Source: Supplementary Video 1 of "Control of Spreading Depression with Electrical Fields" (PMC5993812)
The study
The authors trigger spreading depression (SD, a slow travelling wave of depolarization) in brain slices from P16 to P21 male Sprague-Dawley rats, apply DC electric fields across the cortex, and image the tissue.

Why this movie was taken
It compares a trial with a surface-positive field (bottom, with an inset trace of field in mV/mm against time) with a control trial without field (top, labelled). By the paper's definition, this polarity hyperpolarizes the apical dendrites. The slice is coronal occipital neocortex, pial surface up. The upper pipette, in layer II/III, injects 3 M KCl in a brief pulse to start SD; the lower one, about 900 µm deeper, is for voltage measurement. There is no dye: grey level is transmitted near-infrared light (757 nm), the intrinsic optical signal, dominated here by cell swelling. 4x objective; 4 µm per pixel in the original recording. The inset time axis runs from 0 to about 126, apparently seconds; playback is sped up 3x. The field strength in this trial is not stated apart from the trace.

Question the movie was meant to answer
Does a surface-positive field alter where, how far or how fast the optical change travels through the cortex, compared with control?

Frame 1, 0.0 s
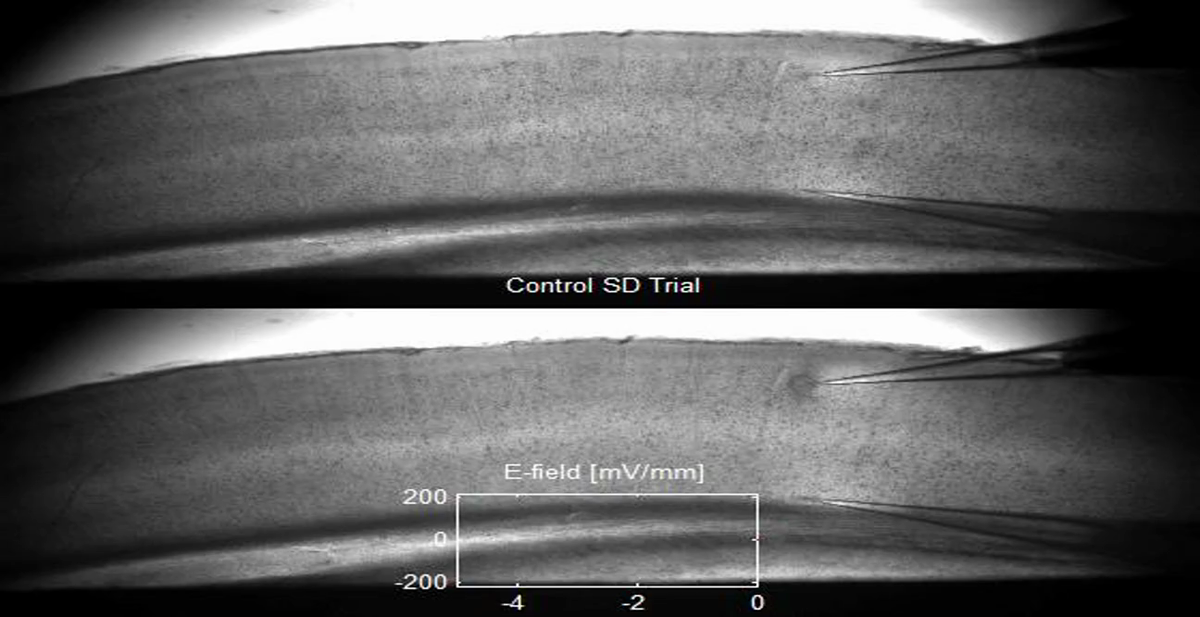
This is a living slab of occipital neocortex. Pyramidal neurons stand perpendicular to the pia, their apical dendrites reaching up toward layer I, with glia and narrow extracellular space between them; beneath the grey matter, the darker curved band is probably white matter, where myelin scatters light. At rest, Na⁺/K⁺ pumps and astrocytic uptake keep extracellular K⁺ at a few millimolar. A large local K⁺ load can overwhelm that clearance: in other work, neurons then depolarize almost completely, release K⁺ and glutamate, and recruit their neighbours, so a wave creeps along at a few millimetres per minute (about 2.5 mm/min in KCl-puffed mouse slices, PMC10408042). Ions and water enter the cells, and the swelling changes how the tissue transmits light. Because dendritic inward currents are thought to help sustain SD, the experiment asks whether hyperpolarizing apical dendrites, which should depolarize the opposite, deeper ends of the same neurons, alters the wave's path or speed.

At this moment both cortices appear at rest away from the KCl pipette, with even laminar texture and no travelling front. In the field trial only, tissue at the layer II/III pipette tip is about a quarter darker than its surroundings. A single frame cannot date it; injury or scattering left by an earlier injection is at least as likely as the start of a KCl pulse, since no ring of swelling surrounds it.

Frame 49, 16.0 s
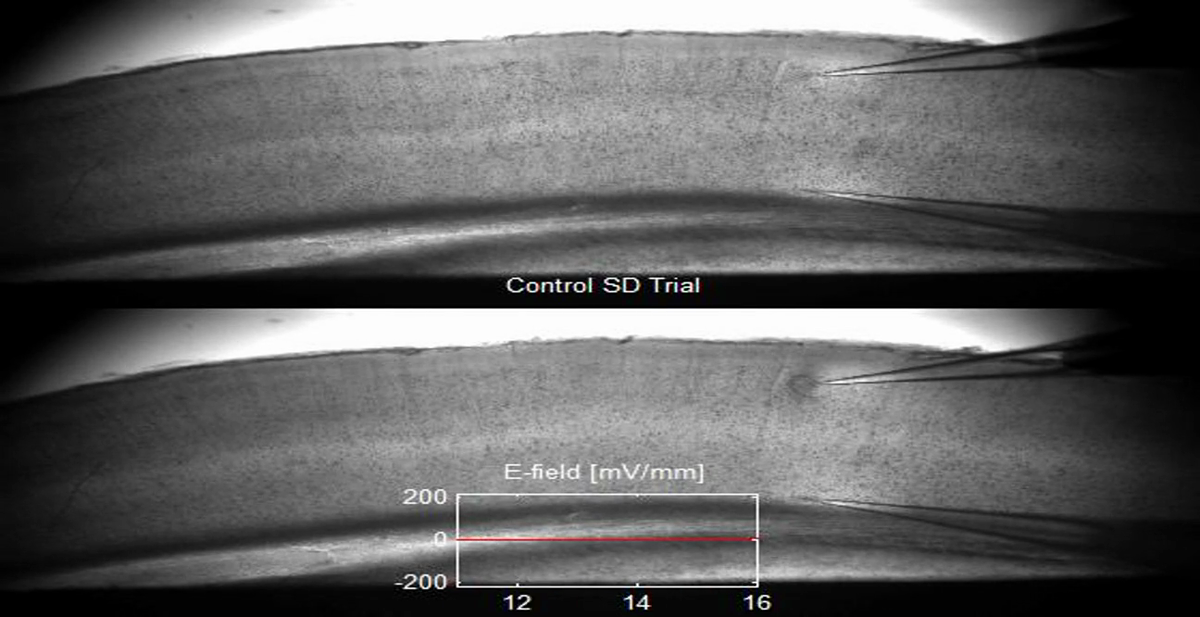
Both cortices stay at rest for these 16 s: no front leaves either KCl pipette, and the layers keep their texture and brightness. Pumps and astrocytes are therefore probably still holding extracellular K⁺ below the point at which SD ignites. The field trace runs flat at zero, so the pyramidal cells have not yet been polarized, and this stretch is a baseline for both trials.

The dark patch at the layer II/III tip in the field trial neither spreads nor fades, so it is not a fresh K⁺ load, which should diffuse, be cleared or ignite a wave within seconds. Lasting injury from an earlier injection fits best: swollen cells would brighten the tissue, whereas persistently distorted dendrites or damaged cells scatter more light. The two panels share the same pial outline, deep bands and fine cellular texture, so they are almost certainly one slice, with the control run probably first. If so, that small site may not start the second SD from quite the same state.

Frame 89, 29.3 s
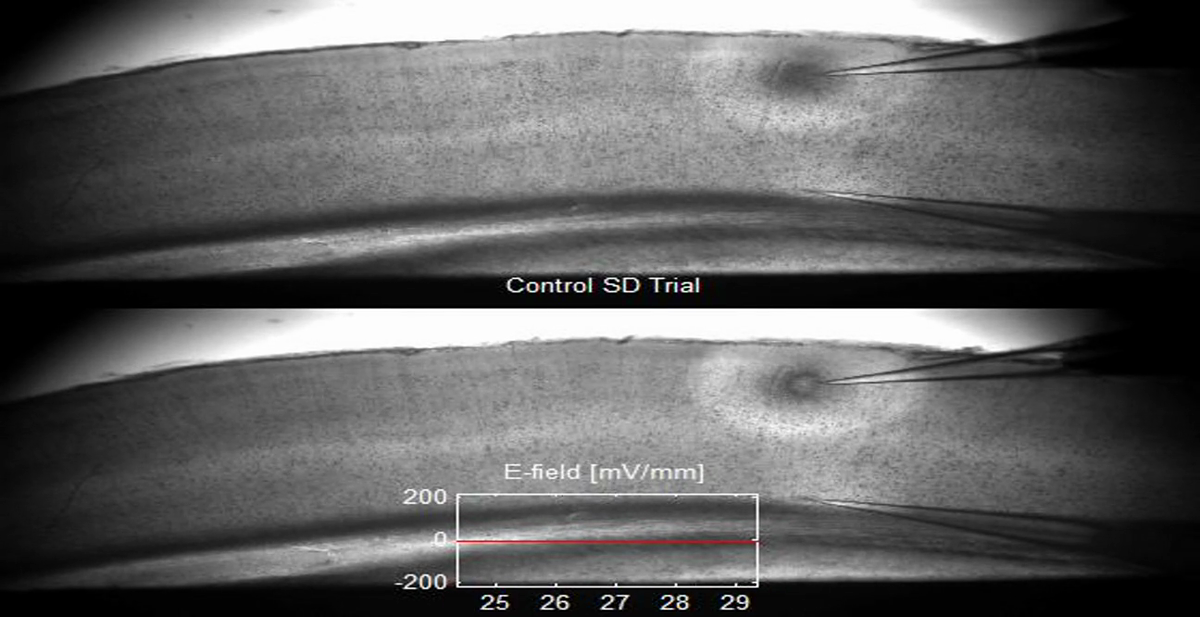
Spreading depression ignites in both cortices. The KCl pulse abruptly darkens tissue at the layer II/III tip, at 18 s in the field trial and 19 s in control, and within about two seconds a brighter ring surrounds each core. Hyperosmotic KCl probably shrinks or distorts cells there and increases scattering. Around it, neurons and glia are probably depolarizing and swelling, which scatters less light and lets more through.

The ring expands sideways at a fairly steady rate of about 3 mm/min (scaled from the pipette spacing, allowing for the picture's roughly 1.4-fold sideways stretch), while both cores partly fade. That favours regenerative recruitment, with each zone releasing K⁺ and glutamate onto the next, over diffusion of the injected K⁺, which should slow and dilute. It now reaches layer I and the middle layers.

From about 20 s the field trace sits some 15 mV/mm below zero, either a recording offset or a weak field of the opposite polarity. The field trial's ring is brighter than control's (about 33% against 20% above rest), so this difference in swelling precedes the main polarization and may belong to the earlier-injured site.

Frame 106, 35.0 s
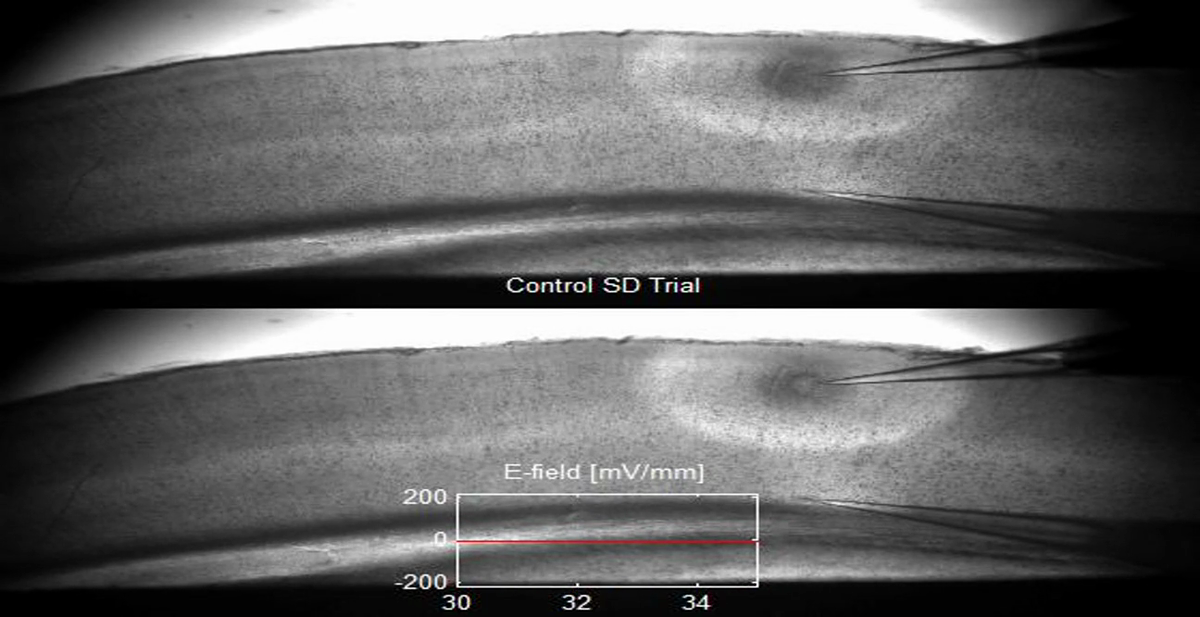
Spreading depression now runs preferentially along the superficial layers: in both trials the swelling front advances sideways at about 3 mm/min, but toward the deep pipette at only about half that, near 1.5 mm/min and slowing. The ring therefore flattens into an oval spanning layer I to the upper middle layers. Superficial cortex is known from other work to be more prone to SD (PMC10676372); dense apical dendrites, abundant NMDA receptors and weaker K⁺ clearance are the usual explanations, and this movie cannot separate them.

Cells are brightest at the leading rim, where swelling is presumably newest. Tissue behind it dims, through partial volume recovery or added scattering from distorted dendrites, and in control this dimming is nearly complete in layer I within about 10 s. The KCl cores have stopped fading in both trials, and the dark zone around each widens slightly, as if injected K⁺ were spreading into its margin.

Both fronts have reached similar distances, although the field trial's pulse came about 1 s earlier. With only a small offset on the field trace, the fronts' shared anisotropy is intrinsic, and this small timing difference is trial-to-trial variation.

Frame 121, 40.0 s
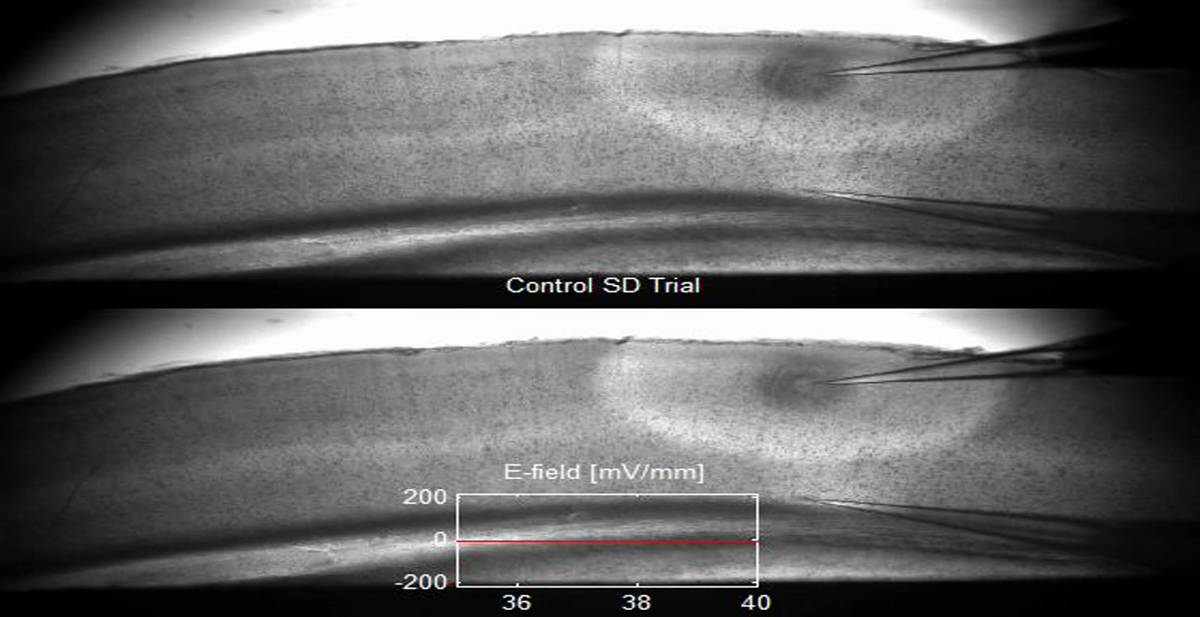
Spreading depression keeps recruiting fresh cortex before the main field. The front runs along the superficial layers at roughly 3 mm/min in both trials and deepens at only about 1 mm/min, so the oval grows longer and its lower edge stays in the middle layers, well short of the deep pipette. This sustained pace fits each zone igniting the next rather than the original KCl spreading.

The brightest swelling stays close to the front, so a given patch brightens and, in most places, begins to dim within several seconds. In other work a rise in transmitted light followed by a fall is read as swelling and then dendritic beading, which raises scattering (PMC5736969); because the depolarization itself usually lasts longer, beading probably explains this dimming better than volume recovery. Layer I near the KCl site is an exception in the field trial: it stays bright there while control's has already returned to its resting level.

Control's rim is fainter, mainly in the superficial layers, yet advances as fast, and both lower edges deepen in step. Optical amplitude therefore does not predict speed here, and these amplitude differences precede the main field.

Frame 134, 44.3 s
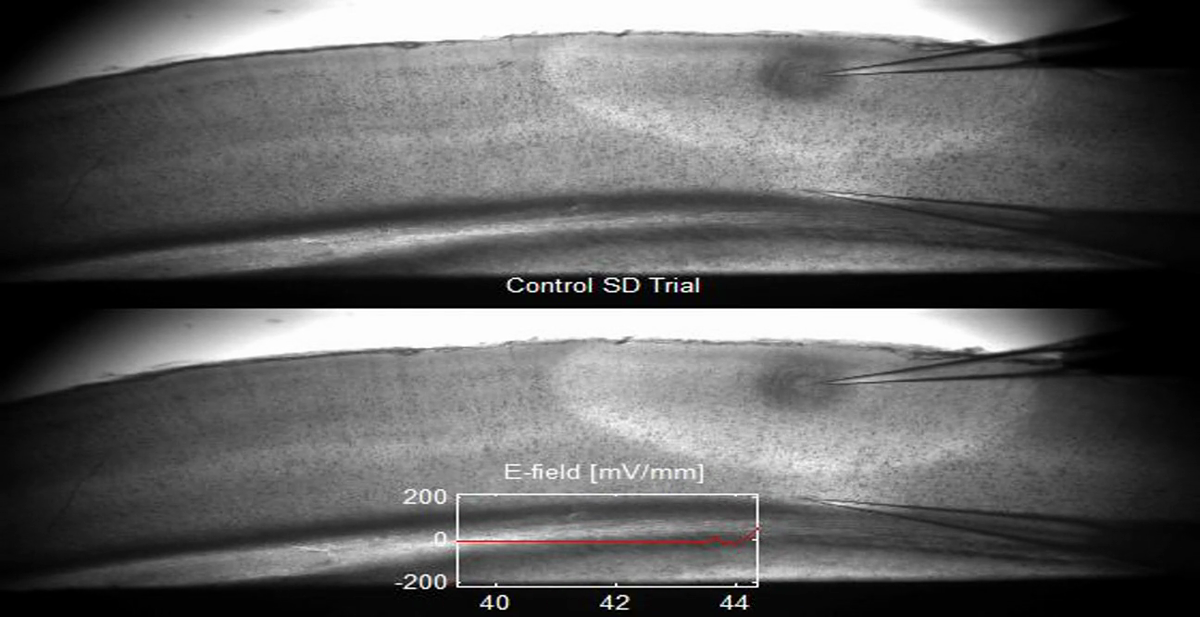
Spreading depression completes its run without the main field here, and polarization of the tissue now begins. In both cortices the superficial front recruits new tissue at about 3 mm/min, while the lower edge deepens at about 1 mm/min. The front therefore leans, with layers I to III depolarizing first and the middle layers following. Since both trials do this, the tilt is intrinsic to the cortex. Control's front has made up its later start and is now slightly ahead near the pia, by about 0.05 mm, and level in the middle layers. That sets the baseline for judging what follows.

At 43.0 s, cortex far ahead of the field trial's wave brightens almost at once: layers II/III by about 5% and the middle layers by about 4% within a second or so, layer I by under 1%. Neither control nor the bath changes. The trace dips and then climbs steeply only from about 44.1 s, so trace and images may be about a second out of step, but the coincidence points to field onset. Cells there are probably polarized strongly enough to fire or take up ions and swell, and the near-silence of layer I fits apical dendrites being hyperpolarized while somata and deeper processes depolarize.

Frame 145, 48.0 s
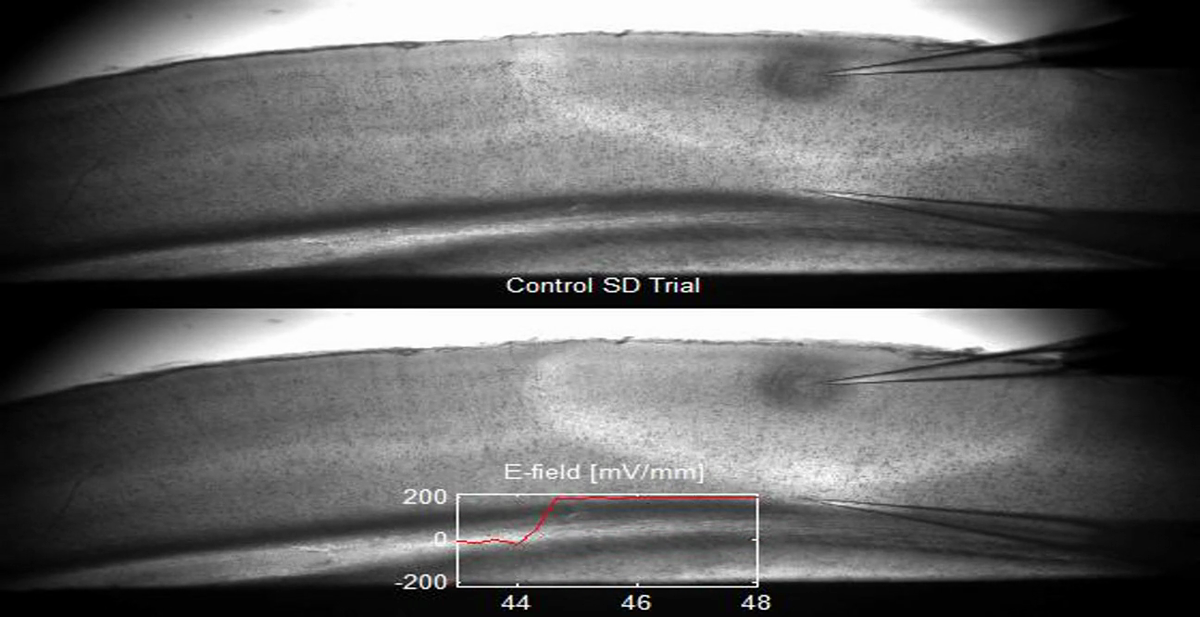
The field trial's pyramidal neurons now sit under a strong sustained field, and spreading depression is already changing course rather than stopping. The trace reaches about 190 mV/mm by 44.8 s and runs flat just inside its axis. From coupling of the order of 0.1 mV per V/m (PMC5955601), dendritic ends could shift by roughly 20 mV. Apical hyperpolarization should restore Mg²⁺ block of NMDA receptors, while deeper compartments move toward threshold.

Control's superficial front keeps about 3 mm/min. In the field trial the front in layer I drops to about 2 mm/min, while in deeper layers it quickens to nearly 4 mm/min. Below the KCl site the lower edge had been descending in step with control's; it now plunges toward the voltage pipette at more than 2 mm/min, against about 1 in control, with strong swelling. Because depth and pace matched until the field came on, deep facilitation is the better explanation.

Ahead of the wave, the weak swelling that appeared at field onset persists in layers II/III and the middle layers and is slowly growing deeper down. Polarization alone can therefore swell cortex slightly without igniting SD there.

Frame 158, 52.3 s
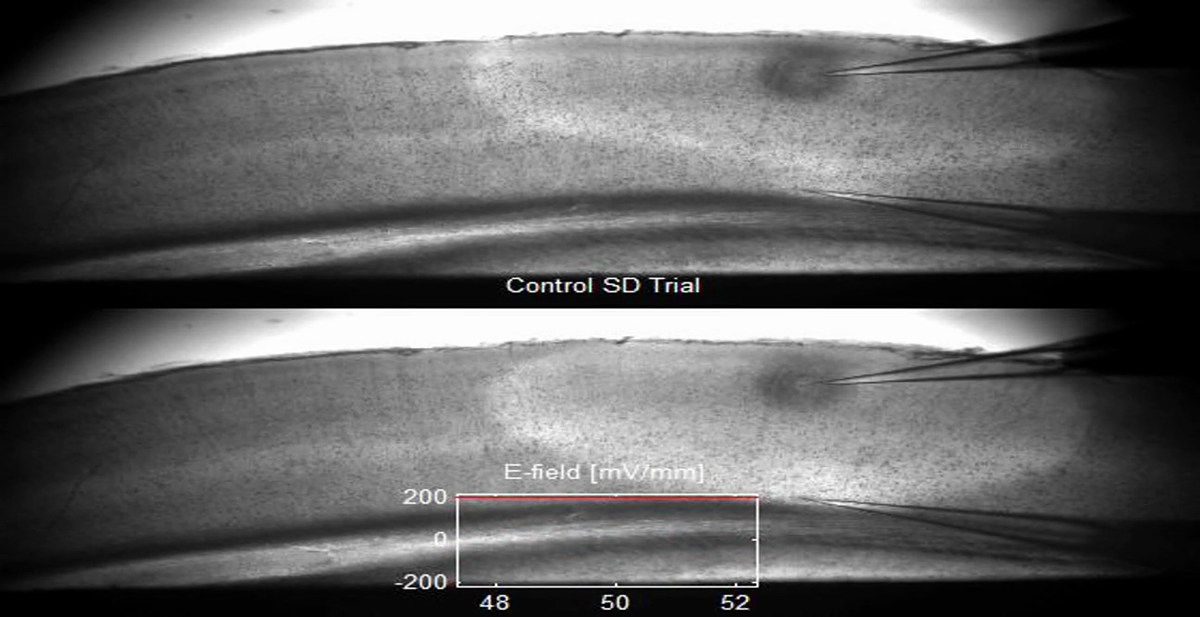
The field is now visibly reshaping spreading depression: in the field trial, the lead is passing from superficial to middle-layer tissue. In layer I the front slows to about 1.5 mm/min, half of control's pace. In layers II/III it still manages nearly 3 mm/min, and in the middle and deep layers it advances at about 3.5 mm/min, turning the leaning edge into a blunt nose whose tip now lies level in layers II/III and the middle layers. On the opposite side of the KCl site the front is blunted in the same way, and swelling near the voltage pipette broadens as SD fills the deepest grey matter. Control keeps its superficial lead, at about 3 mm/min, and its lean.

The field trial's brighter superficial swelling predates the field, but this change of shape does not, and it appears on both flanks. Apical hyperpolarization probably restores Mg²⁺ block and reduces dendritic inward current, while depolarized somata and basal dendrites ignite more readily on arriving K⁺ and glutamate. In mouse slices, blocking NMDA receptors prevents KCl from igniting SD (PMC10408042), which makes this plausible. The superficial wave is slowed, not blocked. One trial pair cannot exclude variation, and the inset hides some deep cortex.

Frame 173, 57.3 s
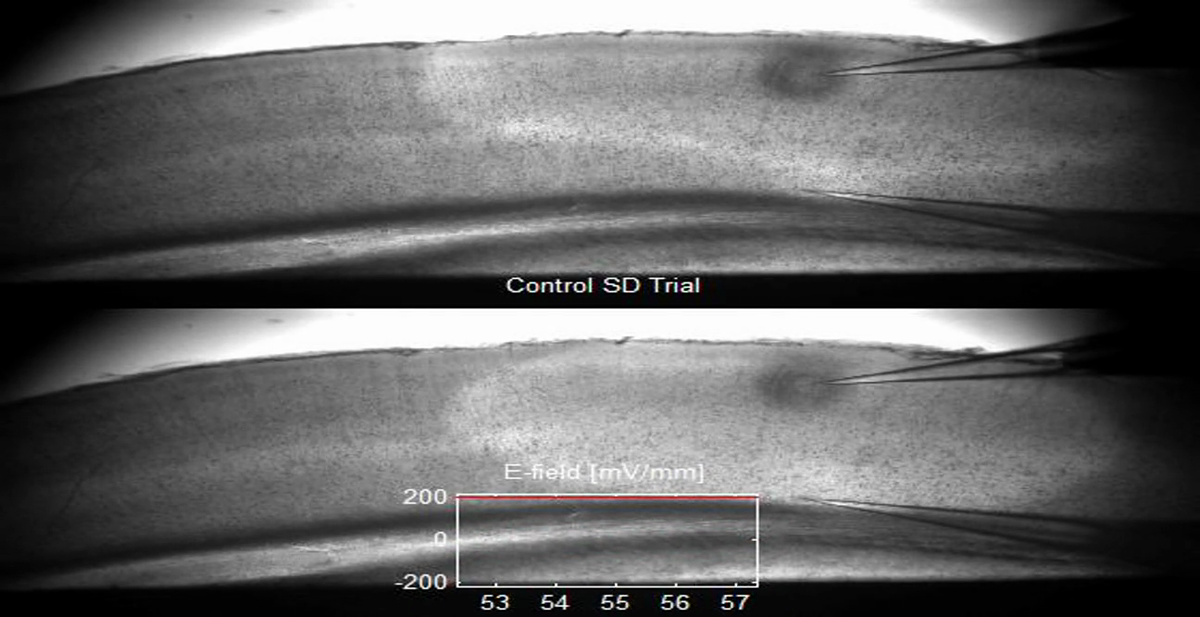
The field is now holding spreading depression out of the most superficial cortex. In the field trial, the swelling edge just beneath the pia barely advances over these 5 s, about 0.4 mm/min. Layers II/III slow to nearly 2 mm/min, the middle-layer nose to about 2.5 mm/min, while the wave deeper down continues at 3 mm/min or more. A wedge of unrecruited tissue therefore lengthens under the pia behind the nose. Control still leads in layers I to III, at a little over 3 mm/min, and keeps its lean.

My last note called the superficial wave slowed but not blocked; near layer I it now nearly stalls. The middle layers' slight speed advantage has already gone, and control's lead is widening. The field therefore redirects the wave deeper without carrying its leading edge farther.

The stall fits hyperpolarized apical tufts lacking enough NMDA-receptor current to regenerate K⁺ and glutamate release, despite K⁺ arriving from active tissue alongside. Depolarized somata and basal dendrites probably carry the wave instead. Behind the stalled edge layer I stays strongly swollen, whereas control's has returned close to rest. Suppressed swelling without blocked depolarization remains possible in the wedge, since membrane voltage in layer I is not shown.

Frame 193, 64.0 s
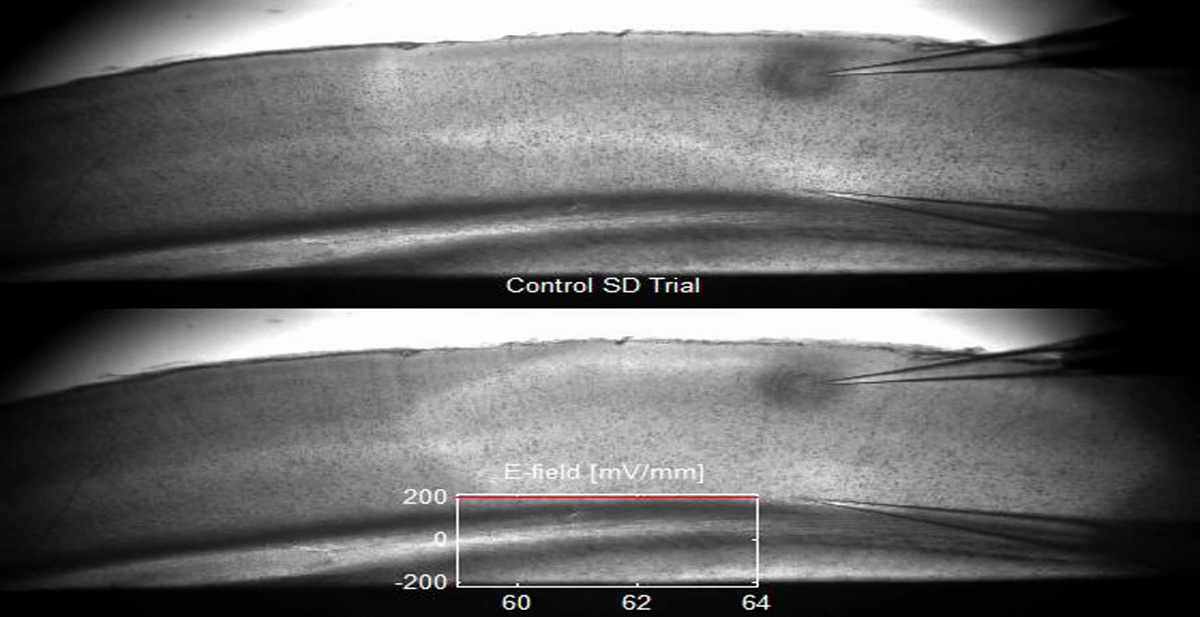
Spreading depression keeps travelling through the middle and deep layers in the field trial, while the subpial edge stops and begins to give ground. The trace still runs at its plateau. The nose advances at about 2 mm/min in the middle layers and 3 mm/min below them, so it settles deeper, with a long oblique edge trailing back toward the pia. Control moves at about 3 mm/min and keeps its superficial lead, so deeper routing brings no gain in distance.

The subpial wedge grows mainly because its outer end lengthens behind the nose. Its inner end also creeps back toward the KCl site into tissue that had brightened, by only about 0.03 mm on this flank and 0.1 mm on the other. At that margin, hyperpolarized apical tufts may be ending a partial depolarization early and losing volume, though dendritic beading could also darken them. Closer to the KCl site the opposite happens: layer I keeps brightening, to about 40% above rest, while control's stays near baseline. Cells there apparently remain swollen instead of passing on to the usual dimming.

The nose's rim is fading, so its swelling contrast is weakening even as it propagates.

